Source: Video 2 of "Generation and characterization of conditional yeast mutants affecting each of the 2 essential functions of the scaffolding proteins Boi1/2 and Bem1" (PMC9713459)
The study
The authors work with budding yeast (Saccharomyces cerevisiae, haploid BY4741/2 background). They image fluorescently tagged Boi1, Boi2 and Bem1 in living cells, and make conditional mutants to study what these proteins do.

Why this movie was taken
It is part of the basic description of Boi1 and Boi2 in otherwise wild-type, untreated cells. Boi2 is tagged with mNeonGreen at its C-terminus at its own gene; this is the only marker. The file itself is not labelled with the protein; Boi2 is inferred from the order in the figure legend (Videos 1 and 2 are Boi1-mNG and Boi2-mNG). The display appears to be inverted greyscale, so darker pixels mean more fluorescence. One panel, a single confocal plane (spinning disk), 50 ms exposure, one frame about every 160 ms, 400 frames; the printed clock runs from 0 to about 63.4 s. Scale bar 2 µm. No structure is labelled in the frames.

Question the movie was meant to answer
Where is the Boi2 signal in the cell, and how, if at all, does it change over about one minute?

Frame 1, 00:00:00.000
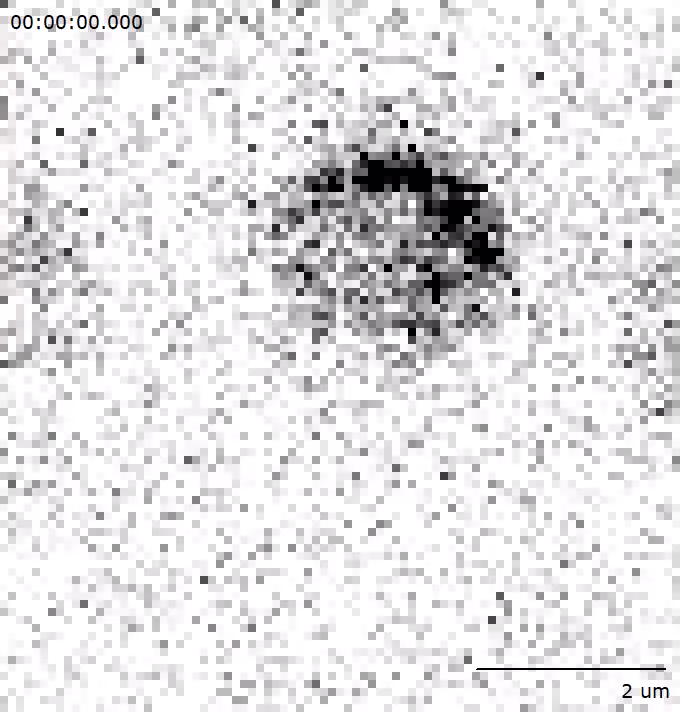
Boi2 is a cortical scaffold that helps a budding yeast cell direct growth to one part of its surface. From other work, its PH domain binds acidic membrane lipids and Cdc42-GTP, while its SH3, SAM and proline-rich regions connect it to partners, including Bem1, which also binds the Cdc42 activator Cdc24. Boi1 and Boi2 overlap in function. Together they support bud growth by linking Cdc42 signalling to the exocyst, which tethers secretory vesicles before they fuse with the plasma membrane. This movie asks whether the Boi2 pool at the membrane holds its place or shifts over a minute in an unperturbed cell.

Boi2 is already polarized: mNeonGreen is concentrated in a patchy cortical crescent covering roughly a third or more of a rounded profile, with weaker signal in the interior and along the opposite edge. The profile is only about 2.5 µm across, so it is probably a bud, with the crescent marking its growing cortex; the mother and neck cannot be made out, so this is a guess. The interior signal is probably cytosolic Boi2 plus autofluorescence. The gaps in the crescent could be real clusters, but with so few photons in 50 ms, a single frame cannot separate them from noise.

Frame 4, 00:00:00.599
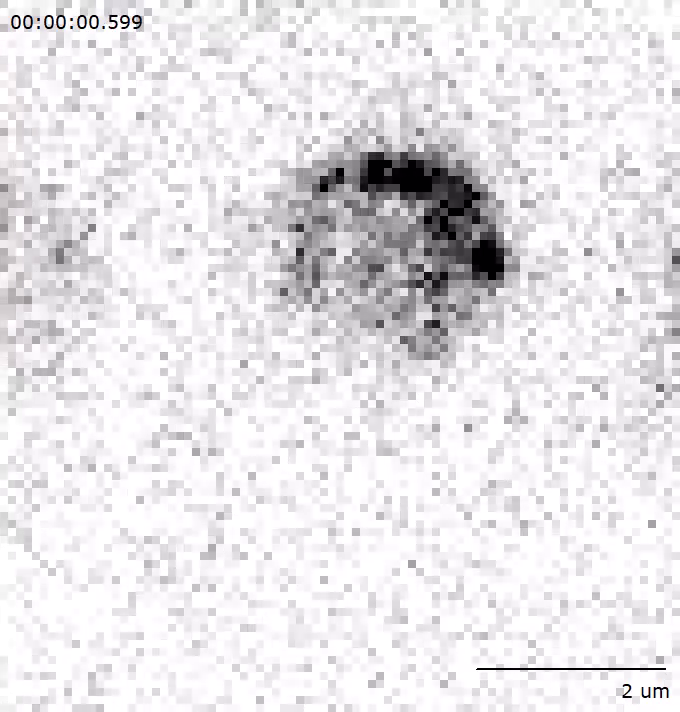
Boi2 keeps its polarized cortical pool over this first 0.6 s, with the crescent in the same place and about the same extent. A free protein would probably spread through a bud this small in well under a second, so the lasting contrast with the interior means Boi2 is held at this membrane, presumably by its lipid and Cdc42-GTP contacts. Individual molecules could still be exchanging, because a steady pool does not show how long each one stays.

The crescent also looks uneven in a repeatable way: a small patch stays separated from the main arc by the same gap, and a dense patch stays at the far end. After the first few frames, each displayed frame is a running mean of the last three exposures, which explains the abrupt smoothing. This frame therefore shares no exposure with the first one, and the repeated pattern favours real Boi2-rich membrane domains over photon noise or carried-over signal. The weaker stretch between the dense patches is not yet distinguishable from flicker. Signal inside the profile also persists, without visible directed movement.

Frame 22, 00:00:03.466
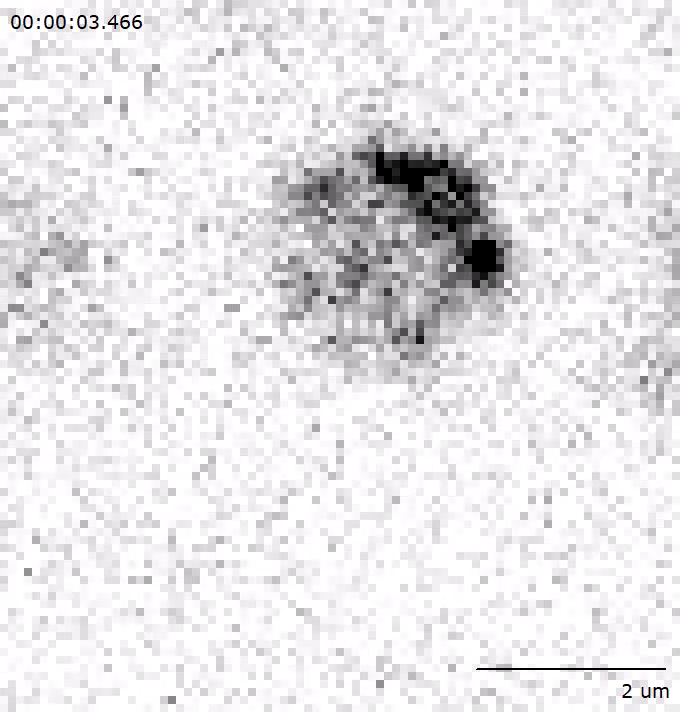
Boi2 keeps its polarized domain for another three seconds, but the arc's near end, facing the small separated patch, begins to empty. Signal in this stretch falls by about a third between 0.4 and 3.3 s, while the densest patch, at the other end of the crescent, stays put at nearly full strength. Bleaching should affect both alike, so Boi2 is probably leaving the near stretch by dissociation or lateral spread, although a slight focus change could contribute.

The far-end patch outlasts many times the three-frame averaging of the display, so a real local accumulation is likely. In other work, single-pass proteins barely move in the yeast plasma membrane (below 0.0025 µm²/s), but a peripheral protein as mobile as Cdc42 (0.036 µm²/s; PMC7291136) would blur a patch about 0.4 µm wide in this time. Local binding, or continued recruitment balancing loss, therefore probably maintains it, though very slow diffusion would look similar. A fold of cortex seen edge-on could also add to its brightness.

The small separated patch weakens and returns, then looks diffuse, so its case as a stable domain is weaker. The arc's internal gaps shift no more than between neighbouring frames.

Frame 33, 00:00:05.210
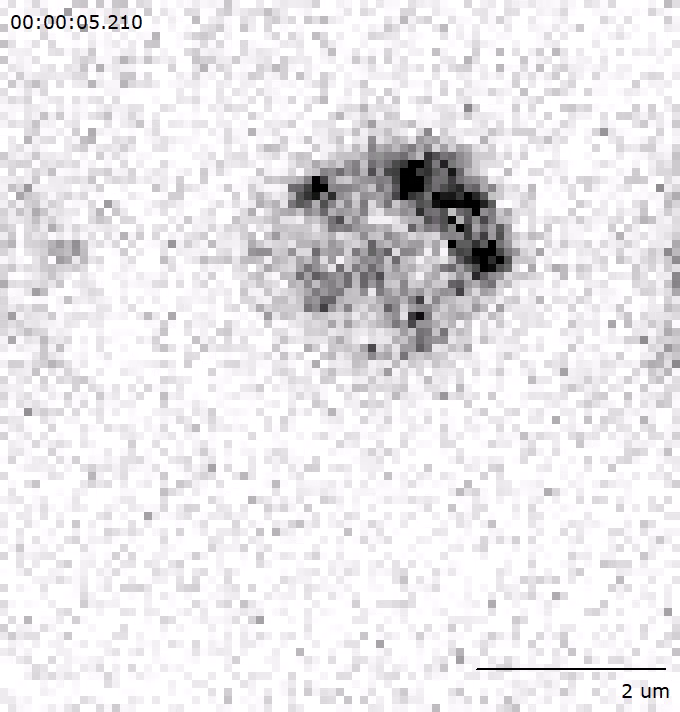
Boi2 stays confined to the same cortical side, but its distribution within that domain now clearly shifts. The near stretch of the arc continues to empty, losing another third of its signal between about 3.3 and 5.2 s, so the arc's near end pulls back to a compact clump and a weaker stretch opens between it and the separated patch. Over the same second or so, the separated patch condenses and gains about a fifth. The dense far-end patch looks broken at 5.2 s, but its signal over one-second averages is unchanged, so that is flicker.

Bleaching alone cannot explain gain at one site and loss at its neighbour. Boi2 is probably exchanging with the cytosol or diffusing along the membrane between short-lived clusters, while Cdc42-GTP and lipid binding keep the whole domain in place. The loss and gain are next to each other, so a short move along the cortex is possible, but no molecules are seen to pass. A slight tilt or focus change in this single plane could mimic this. The small patch's return at its earlier site partly restores the case for a recurring domain.

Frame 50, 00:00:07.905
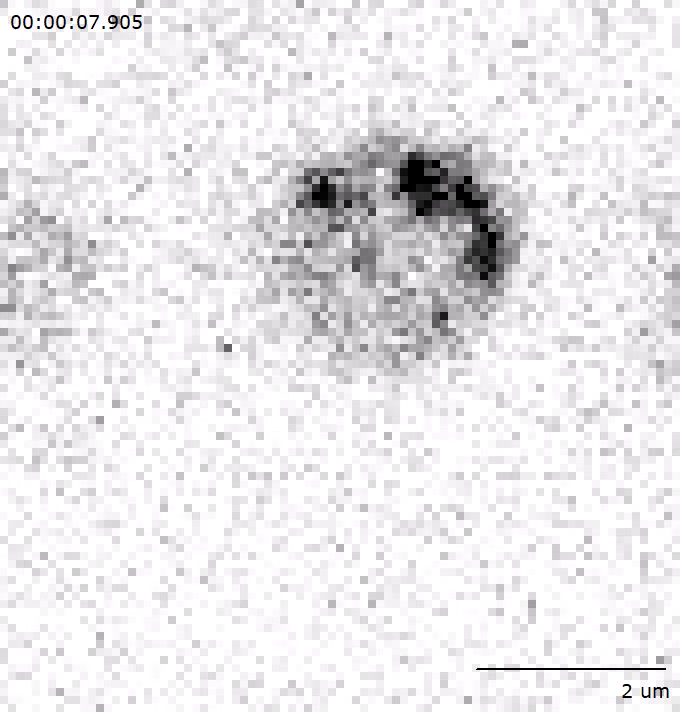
Boi2 holds the same cortical domain for another 2.7 s, with both ends of the shortened main arc keeping their places, so this interval shows local rearrangement within a maintained polar cap rather than movement or spreading of the cap. The far-end patch is compact from 5.7 s to about 6.5 s, then merges into the band. The clump at the other end, facing the small separated patch, persists throughout.

From about 7.0 s, Boi2 fills the weaker stretch between these two patches, making the arc more continuous. This could be recruitment from the cytosol, lateral diffusion or a slight focus change. The separated patch fades and sharpens repeatedly at one site, with the gap beside it never filling. That recurrence favours a local binding site, perhaps enriched in Cdc42-GTP or acidic lipids, with Boi2 probably turning over on it.

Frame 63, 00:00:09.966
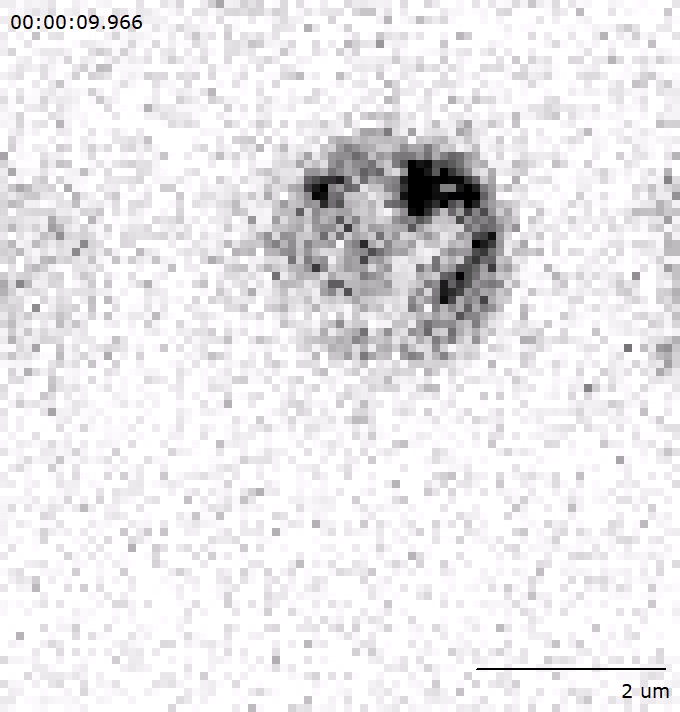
Boi2 redistributes within its polar domain: it builds up at the end of the arc facing the separated patch and thins at the far end. The clump at the near end becomes denser and more solid from about 9.0 s and stays so across successive frames, which is hard to explain by flicker. The far-end patch loses density after 9.0 s, and by 9.65-10.0 s a thin, weaker tail runs beyond it, so the arc's far end no longer looks fixed, as I had described it.

Local recruitment at one site with net loss at the other, probably through exchange with the cytosol, would explain this without flow. No patch is seen travelling between them.

The tail curves inside the cell outline, and a streak briefly runs inward from the separated patch at about 9.0-9.3 s. These could be obliquely cut cortex or internal membrane, so some "interior" signal may not be cytosolic. A small tilt or focus change could also contribute. The gap beside the separated patch persists, still suggesting distinct binding sites.

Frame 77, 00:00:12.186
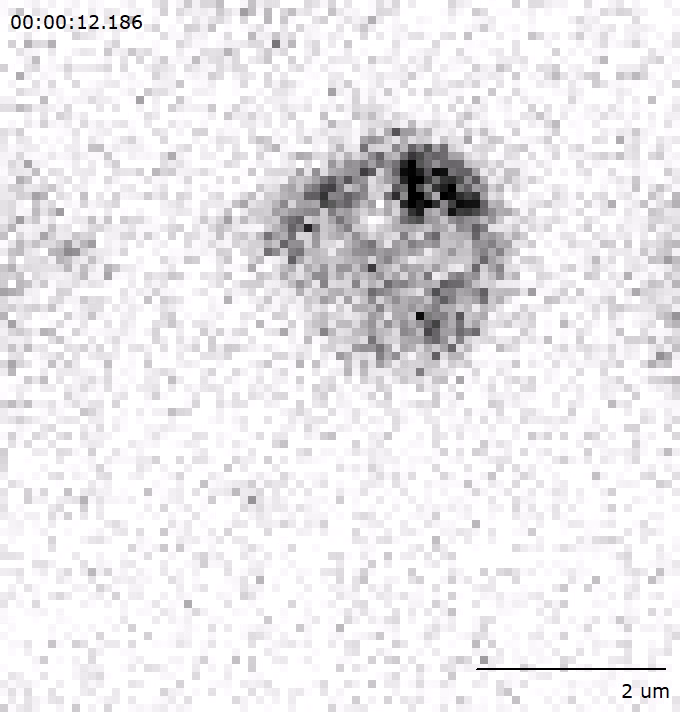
Boi2's strong pool contracts toward the arc end facing the separated patch, continuing the thinning at the far end. At 10.3 s the arc is still continuous; by 10.8 s the far part of its flank has faded, and the far-end site falls to roughly half its 10 s level by 11.8 s, while the flank next to the clump stays strong. A small spot remains about 0.5 µm beyond the old far-end site. It stays in nearly the same place until about 11.4 s, then becomes diffuse. The separated patch also loses its compact core after 11.4 s, leaving weaker signal spread along nearby cortex. Weak, diffuse Boi2 signal meanwhile rises on the side opposite the clump.

The arc frays without a patch moving toward the surviving clump, so net dissociation or local dispersal fits better than flow. Perhaps Cdc42-GTP or lipid binding remains stronger at the clump, but neither is imaged. The clump also becomes less solid, so bleaching or a focus change could contribute, with weaker sites dropping out first. Its inward-reaching limb suggests obliquely cut membrane. My description of a cap with a constant extent no longer holds: its polarity persists, but the strongly enriched area shrinks within seconds.

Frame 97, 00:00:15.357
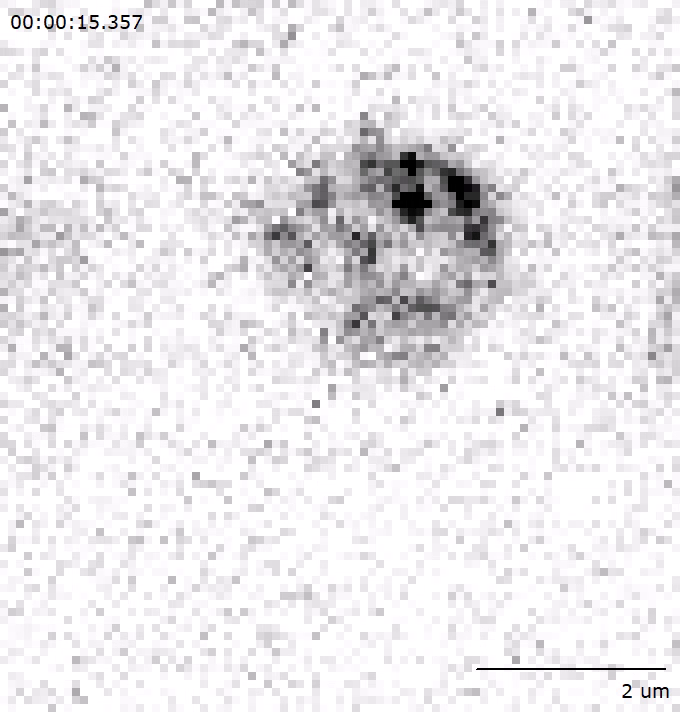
Boi2 re-enriches the far part of the flank that had just emptied, so the shrinkage in my last note was reversible. From about 13.3 s the cortical band lengthens again toward the far end, and it remains as a dense, continuous stretch to 15.4 s. Bleaching cannot restore signal, so renewed recruitment, lateral spread or a return of this membrane to focus is more likely.

Meanwhile the clump at the near end resolves into parts. Its inward limb thins near the cortex after 13.8 s, leaving a compact Boi2 spot roughly 0.7 µm inside the outline. The spot holds one position from about 13 s and lies where the limb's inner end already was, so this is not evidence of inward transport. It could be a cluster on obliquely cut cortex or, less certainly, an internal membrane.

Weak signal also enters the gap toward the separated patch by 14.9-15.4 s, so that gap is not a fixed exclusion zone. Boi2 probably binds and leaves sites across a persistent polar domain.

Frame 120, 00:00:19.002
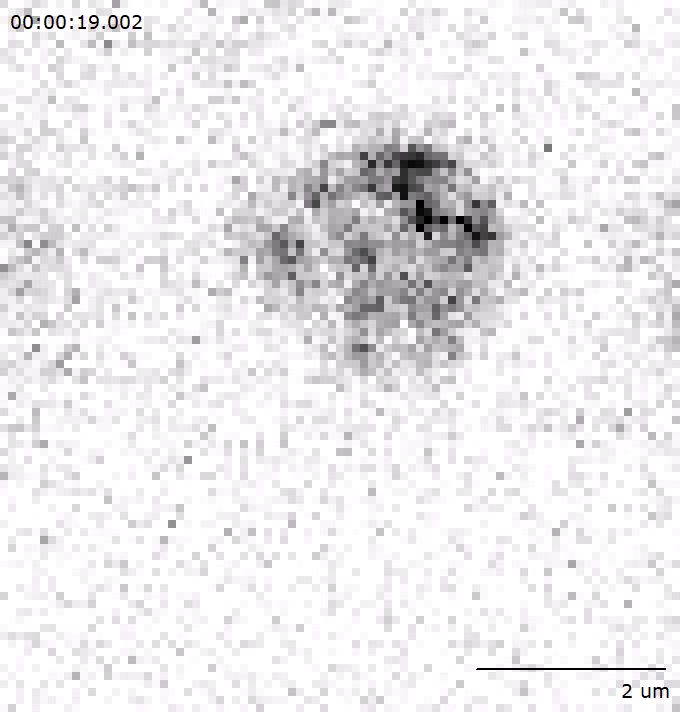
Boi2 loses its strong hold on the flank again while persisting at a site inside the outline. The cortical band stays dense and continuous to about 16.0 s, weakens by 16.6 s, and by 17.7-18.4 s leaves a patch near the far end and a faded stretch before it. The flank has now filled and emptied more than once, which fits repeated binding and release within the polar domain, though small focus changes could produce the same cycle.

The inner spot outlasts the flank. It holds its site to about 17.6 s, then by 18.5 s has shifted a little over 0.1 µm away from the clump. A freely moving vesicle would probably travel farther, so an anchored or slowly diffusing cluster on obliquely cut cortex remains the simpler explanation; a tethered internal membrane is possible. At 19.0 s, Boi2 forms a bent band from the near-end clump through this spot to the far-end patch, lying inside the weakened flank. The final link strengthens only over the last half second, about the span the display averages, so it is not yet evidence of transport or of a continuous structure.

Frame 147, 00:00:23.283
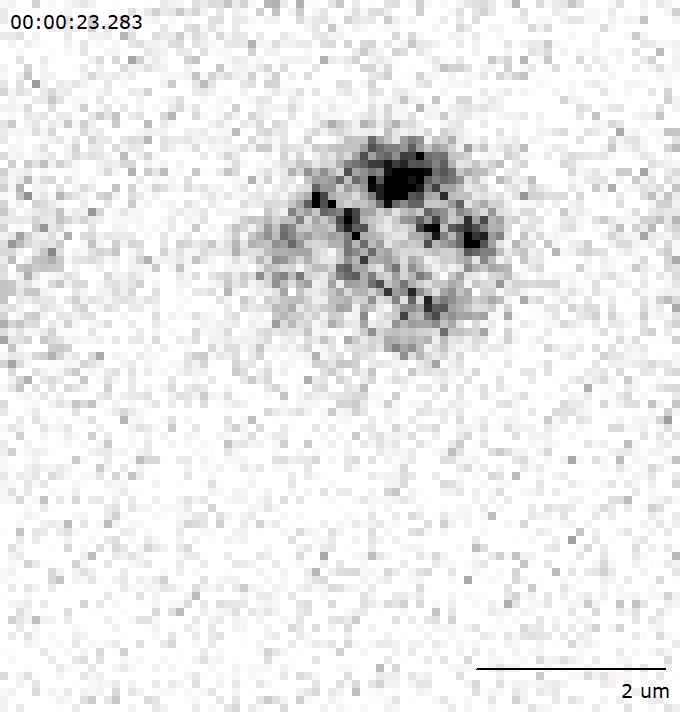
Boi2 concentrates at the near end of its polar domain: the clump tightens from about 20.4 s, then grows into a solid mass roughly 0.6 µm across by 22.6-23.3 s. Bleaching cannot cause this gain. Net recruitment is likely, perhaps where Cdc42-GTP is locally high, since in other work Bem1 and Cdc24 reinforce active Cdc42; merging of neighbouring clusters or a focus shift would look similar.

The bent band seen at 19.0 s breaks by 19.8 s, so it is better read as separate clusters than as one structure. The far-end patch keeps its site, but the inner spot creeps on: by 22.4 s it sits about 0.3 µm from where it was at 17.6 s, moved away from the clump and roughly toward the far-end patch. The clump and separated patch do not shift with it, so this is not drift of the whole cell. Slow diffusion of a Boi2 cluster along curved cortex would fit this pace; a local tilt, or loss on one side and gain on the other, could look the same.

Boi2 also recurs at a second inner spot, beside the separated patch, from 21.0 s on. With several clusters inside the outline, the plane may be grazing curved cortex, and my cytosolic reading of the interior signal weakens further. The line running from this spot across the profile is clear only at 23.3 s, so it is not yet evidence of a filament or transport.

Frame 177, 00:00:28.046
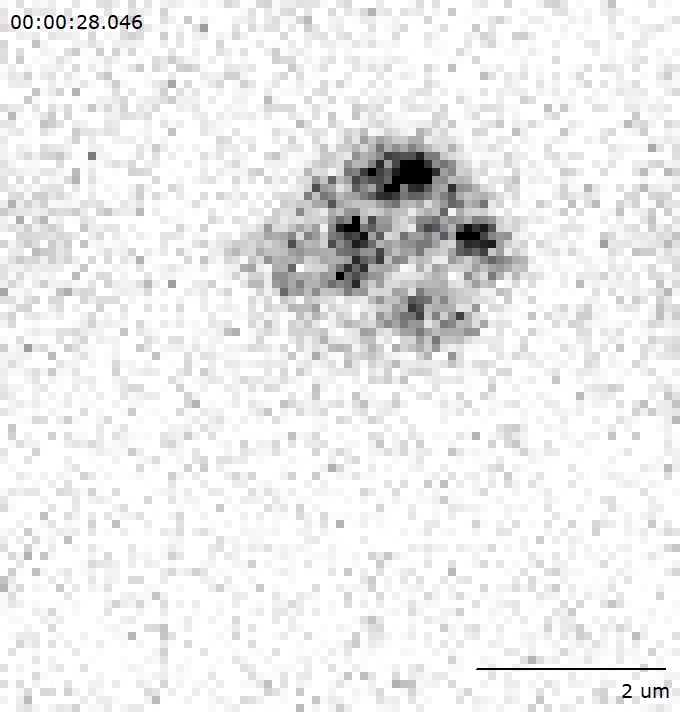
Boi2 now occupies several discrete clusters across the profile, so a single cortical crescent no longer describes it well. The near-end clump and far-end patch stay strong at their old sites throughout, and the far-end patch gains signal to 27.1 s, which suggests stable binding sites even if molecules exchange. The cluster inside the separated patch strengthens by 25.7 s and gains a second lobe by 27.3 s that is still present at 28.0 s, while the separated patch itself stays weak. Local recruitment probably builds this cluster, though a small focus shift onto grazing cortex would look similar.

The inner spot near the far-end patch stops creeping and holds its new site from about 22.4 s. It appears bridged to that patch at 26.5 s, but fades in place, still about 0.5 µm away, so dissociation beside a persistent neighbour fits better than merging. The far-end patch's gain as the spot fades could be exchange between them, but no transfer is seen.

A diffuse Boi2 patch also persists on the side opposite the clump for much of this interval, so the domain is less one-sided than I described. The line across the profile has broken up by 24.1 s, giving no support for a filament or transport track.

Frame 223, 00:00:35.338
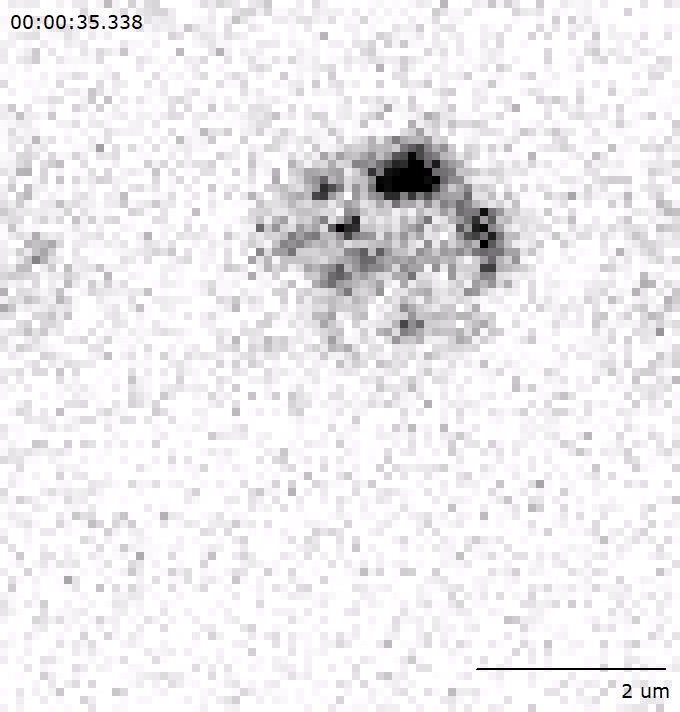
Boi2 now keeps one dominant cluster while its other sites change, so the domain becomes more uneven without losing its polarity. The near-end clump stays in place throughout, about 0.6-0.7 µm across, despite 35 s of imaging, though its core saturates the display and real gains there cannot be read. Sustained Boi2 binding with continued recruitment probably maintains it, perhaps by feedback through Bem1, Cdc24 and Cdc42, which are not imaged.

The two-lobed inner cluster persists to about 35.0 s, changing shape within roughly the same area, then loses about a third of its signal within half a second, leaving a small remnant by 35.3 s. It therefore lasted several seconds, too long for flicker. Its neighbour, the separated patch, strengthens from about 34 s, so gain there begins before the loss. That could be exchange between sites, but transfer is not visible, and such abrupt, paired changes would also follow a small focus shift off grazing cortex.

Boi2 at the far-end patch alternates between a compact spot and a band along the cortex, briefly joined to the clump near 33.0 s, consistent with reversible filling of the flank. The opposite-side patch, which had lasted for seconds, largely disperses by 29 s and returns only faintly, so that side also binds Boi2 only transiently.

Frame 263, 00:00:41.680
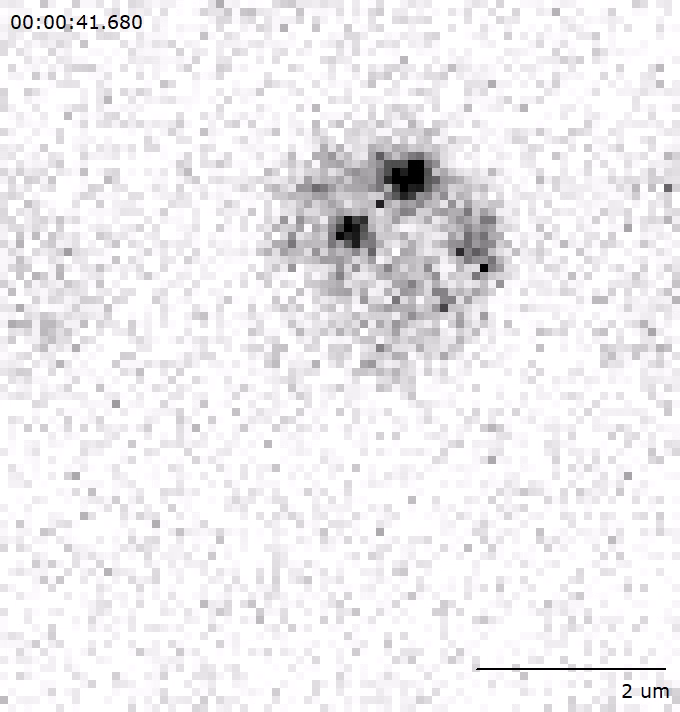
Boi2 rebuilds a cluster at an inner site while its far-end patch declines, so the polar domain again shifts its balance between recurring sites. The inner cluster is a small spot at 36.4 s and diffuse at 37.4 s. It re-forms by 38.5 s and is compact and dense at 41.7 s, in nearly the same place, with roughly half again the signal it had at its weakest. Repeated recruitment to a local anchor would explain this return, although focus could contribute.

The far-end patch is dense until 37.4 s, spreads into a band, then remains weak and diffuse from 40.6 s. No patch crosses the space between them, so separate binding and release are more likely than transport.

Boi2 still holds the near-end clump in place. Its saturated core appears to shrink, but the clump as a whole narrows only from about 0.6 to 0.5 µm, so much of the apparent loss is its edge falling below the display limit as the signal bleaches. Bleaching cannot explain the inner cluster's gain.

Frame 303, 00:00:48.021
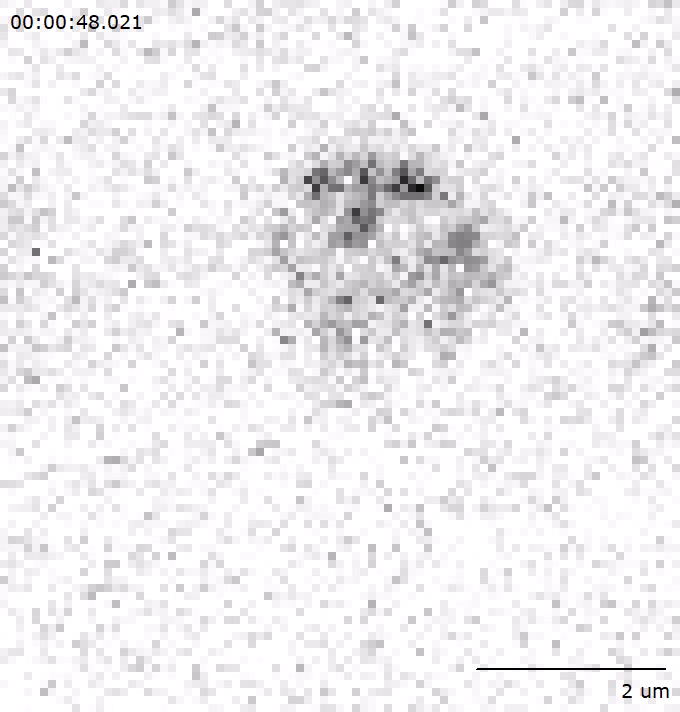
Boi2 holds three recurring clusters for most of this interval, then its two strongest weaken together. The near-end clump stays in place to 46.9 s and condenses from about 0.5 to under 0.4 µm across, while the inner cluster also keeps its site. The far-end patch, diffuse until 43.7 s, is compact again by 44.9 s and remains so to 46.9 s, so its decline in my last note was another reversible phase, consistent with renewed recruitment to a persistent site.

Boi2 also spreads as a weaker band across the gap between the clump and the separated patch, supporting binding throughout this cortex rather than only at fixed spots.

By 48.0 s the clump is faint and broken, having lost about 30% of its signal within a second, and the inner cluster has lost about a quarter. The far-end patch becomes diffuse but keeps roughly the same total, so spreading fits better than loss there. The separated patch and the band beside it hold. The loss is therefore selective: local release of Boi2 is possible, and a small focus change off the clump and inner cluster is an equal rival. Slow bleaching alone is unlikely.

